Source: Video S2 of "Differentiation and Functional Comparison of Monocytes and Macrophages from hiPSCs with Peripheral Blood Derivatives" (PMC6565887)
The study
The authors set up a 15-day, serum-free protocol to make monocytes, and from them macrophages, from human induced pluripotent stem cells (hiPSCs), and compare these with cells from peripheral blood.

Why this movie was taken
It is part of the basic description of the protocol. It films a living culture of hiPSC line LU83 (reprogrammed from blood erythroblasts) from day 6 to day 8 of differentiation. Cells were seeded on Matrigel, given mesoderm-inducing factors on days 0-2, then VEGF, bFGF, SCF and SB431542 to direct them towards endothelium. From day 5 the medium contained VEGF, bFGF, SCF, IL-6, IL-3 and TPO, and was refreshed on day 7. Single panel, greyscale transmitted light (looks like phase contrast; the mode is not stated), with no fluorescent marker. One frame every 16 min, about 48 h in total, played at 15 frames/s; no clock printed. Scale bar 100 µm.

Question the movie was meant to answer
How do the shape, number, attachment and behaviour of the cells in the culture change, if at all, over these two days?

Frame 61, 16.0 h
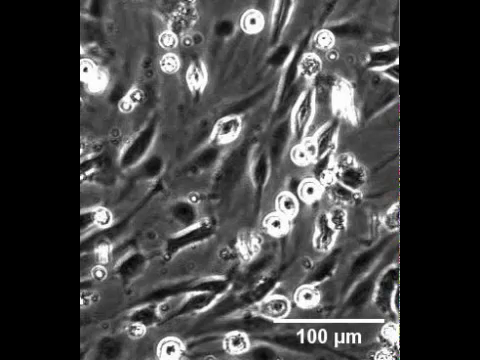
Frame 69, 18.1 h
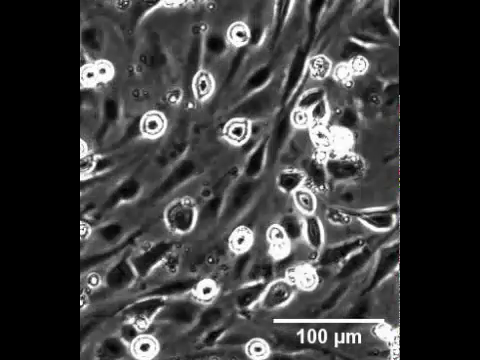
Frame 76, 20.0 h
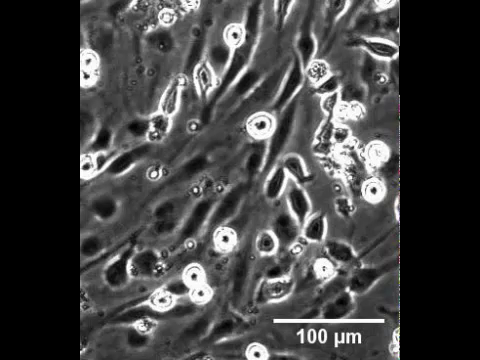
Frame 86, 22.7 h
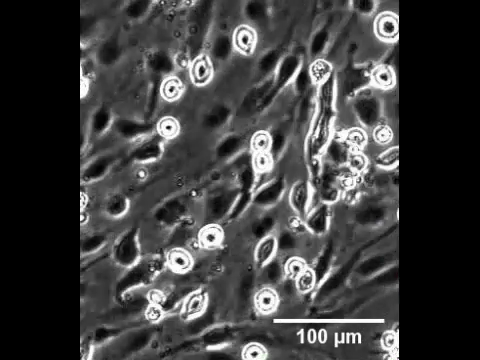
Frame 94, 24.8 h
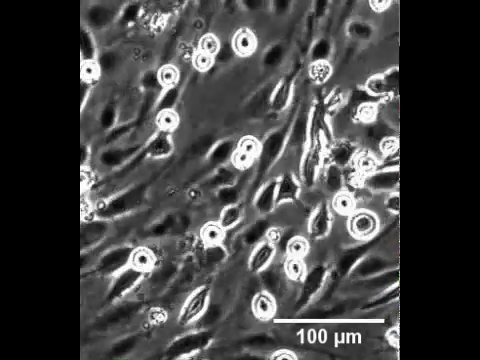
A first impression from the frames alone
One lineage runs from slow rounding through division to lasting roundness and loss of one daughter. Seen: a spindle cell draws in from about 13 h, is spherical by about 19 h, forms a doublet by 22.7 h, and its daughters stay round for about 11 h before one blurs and disappears by 34.1 h. Daughters of flat cells elsewhere usually respread within about an hour. The sequence suggests that low adhesion began before mitosis and passed through it, so division may multiply a cell already in transition rather than trigger the change. Known: endothelial-to-haematopoietic transition involves rounding and release. Neither fate nor identity is marked here, and this is one lineage.

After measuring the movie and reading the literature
Cell rounds up hours before it divides
In a stem-cell culture making blood cells, one spindle-shaped cell rounded up over several hours, divided about four hours later into two round cells that stayed paired for 11 hours, and one then left; of four cells that were already round before dividing, only this one gave two daughters that both stayed round without stretching out again during those hours.

What could not be tested: the cells carry no marker or cell-cycle reporter, no arrest was done here, and Video S1 is too coarse for single divisions. The one available test, scoring other lineages, was inconclusive and went against the strict form of the claim.

The flagged lineage itself is real. A dark spindle at 13.1 h gains a halo, is lens-shaped for hours, and is a sphere from about 18.9 h (aspect ratio 1.47 at 14.7 h, 1.02 at 19.5 h). About 3.5 h later it divides, between 22.4 and 22.7 h, into two smaller round cells. They stay paired about 11 h. At 33.9 h one is out of focus above its sister; at 34.1 h it is gone. The sister re-elongates at 34.4-36 h, rounds again and is undivided at 48 h. Drift and duplicate frames do not explain this.

I scored eight divisions by eye. Four mothers were round or drawn in for two hours or more beforehand (A, B, D, E). Only A gave two daughters that both stayed round for 10 h; in B and D one cell re-elongated and then rounded, and in E a probable daughter became a lasting spindle. Four mothers were not stable spheres beforehand. Two flat ones (K, M) gave daughters flat within about 32 minutes, as the first reader said. But J's daughters rounded up 3-4 h after division, and C gave one daughter round at once for at least 12 h. At least one daughter was round at once and for hours in 4 of 4 against 1 of 4 (p = 0.14). One further cell, F, stayed round about 24 h with no recognised division.

Seen, then: in 4 of 8 scored divisions rounding preceded mitosis. Inferred: the focal cell was in endothelial-to-haematopoietic transition and divided part-way through (about 0.65). Untested: identity, cause, and whether division matters. Permanent release is not shown, because an extra round cell appears nearby in the frame of the loss.

The source text, Figure 1 and Figure S1 report non-adherent progenitors emerging from adherent endothelium and marker percentages, but I found no division or lineage there. The nearest known result is zebrafish imaging in which cells already emerging divide, regain their form and leave one after the other (PMC11136496). In human cultures, cell-cycle block prevents progenitor formation (PMC7329542), against division as mere multiplication. What remains new is a human-culture case with variable order among neighbours: a known kind, of modest interest.

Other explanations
1) Long mitotic arrest or prolonged G2/M rounding. For: sphere for 3.5 h before cleavage. Against: lens-shaped for hours before that, K, M and J mitoses take 1-2 frames, daughters do not respread. About 0.1.
2) Dying or anoikis-prone cell. For: rounding, loss of one daughter. Against: clean symmetric division, smooth halos, survivor intact 25 h later. About 0.05.
3) Already haematopoietic or loosely adherent cell that had only spread temporarily. For: reversible spreading in the survivor, in cells of B, D and E, and in F's neighbour (round f61-67, spindle f77-79). Against: before f50 it is a dark flat spindle like its neighbours. About 0.2.
4) Lost daughter moved and re-landed: an extra round cell appears beside a doublet at lower right in the very frame of the loss, f129. Not excluded; separation from the sister is shown, permanent release is not. This rival concerns only the ending.
5) Landing or tracking swap instead of division: disfavoured by smaller cell size and continuity at f85-86.

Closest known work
Nearest: PMC11136496 (passages read), zebrafish aorta live imaging. An EHT cell begins extruding, divides during emergence, daughters stay in contact, regain the mother's morphology and exit sequentially; the authors exclude a short-term mechanical effect of division. Same: transition starts before mitosis, passes through it, paired daughters leave at different times. Differs: embryo, fluorescent markers, minutes to hours. Left as new: only the human-culture setting, the 11 h pairing, and a few unmarked lineages with variable order.
PMC7329542 (opened), hPSC-derived EHT: FUCCI and EdU show emerging clusters cycling; 48 h nocodazole blocks HPC formation and remaining RUNX1+ cells are elongated. Same system type, and already the arrest test proposed by the first reader; its result pulls against 'division merely multiplies'. No single-lineage order in the passages read.
PMC5469869 (passages read), mouse Fucci: pro-HSCs cycle slowly, then proliferate. No lineages in the passages read.
PMC6565887 (source): non-adherent HPCs emerge from adherent HE.

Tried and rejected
A ring-template detector meant to count divisions automatically missed many round cells and picked dark spots, so lineages were scored by eye and may be selected. Apparent division of F at f51-52 rejected: a neighbouring spindle rounds beside it and F does not shrink. G1 near f115-116 rejected as contact between round cells. H already round when first seen at about f130, divides about f145, uninformative. Daughter diameter at f87 (11 um) failed because halos overlap. Halo-mask areas before f56, and at f59, are invalid because the halo is open. My own first reading that B and D 'follow the focal order well' was narrowed after frame-by-frame review: one cell re-elongates in each. Permanent release of the lost daughter could not be established.

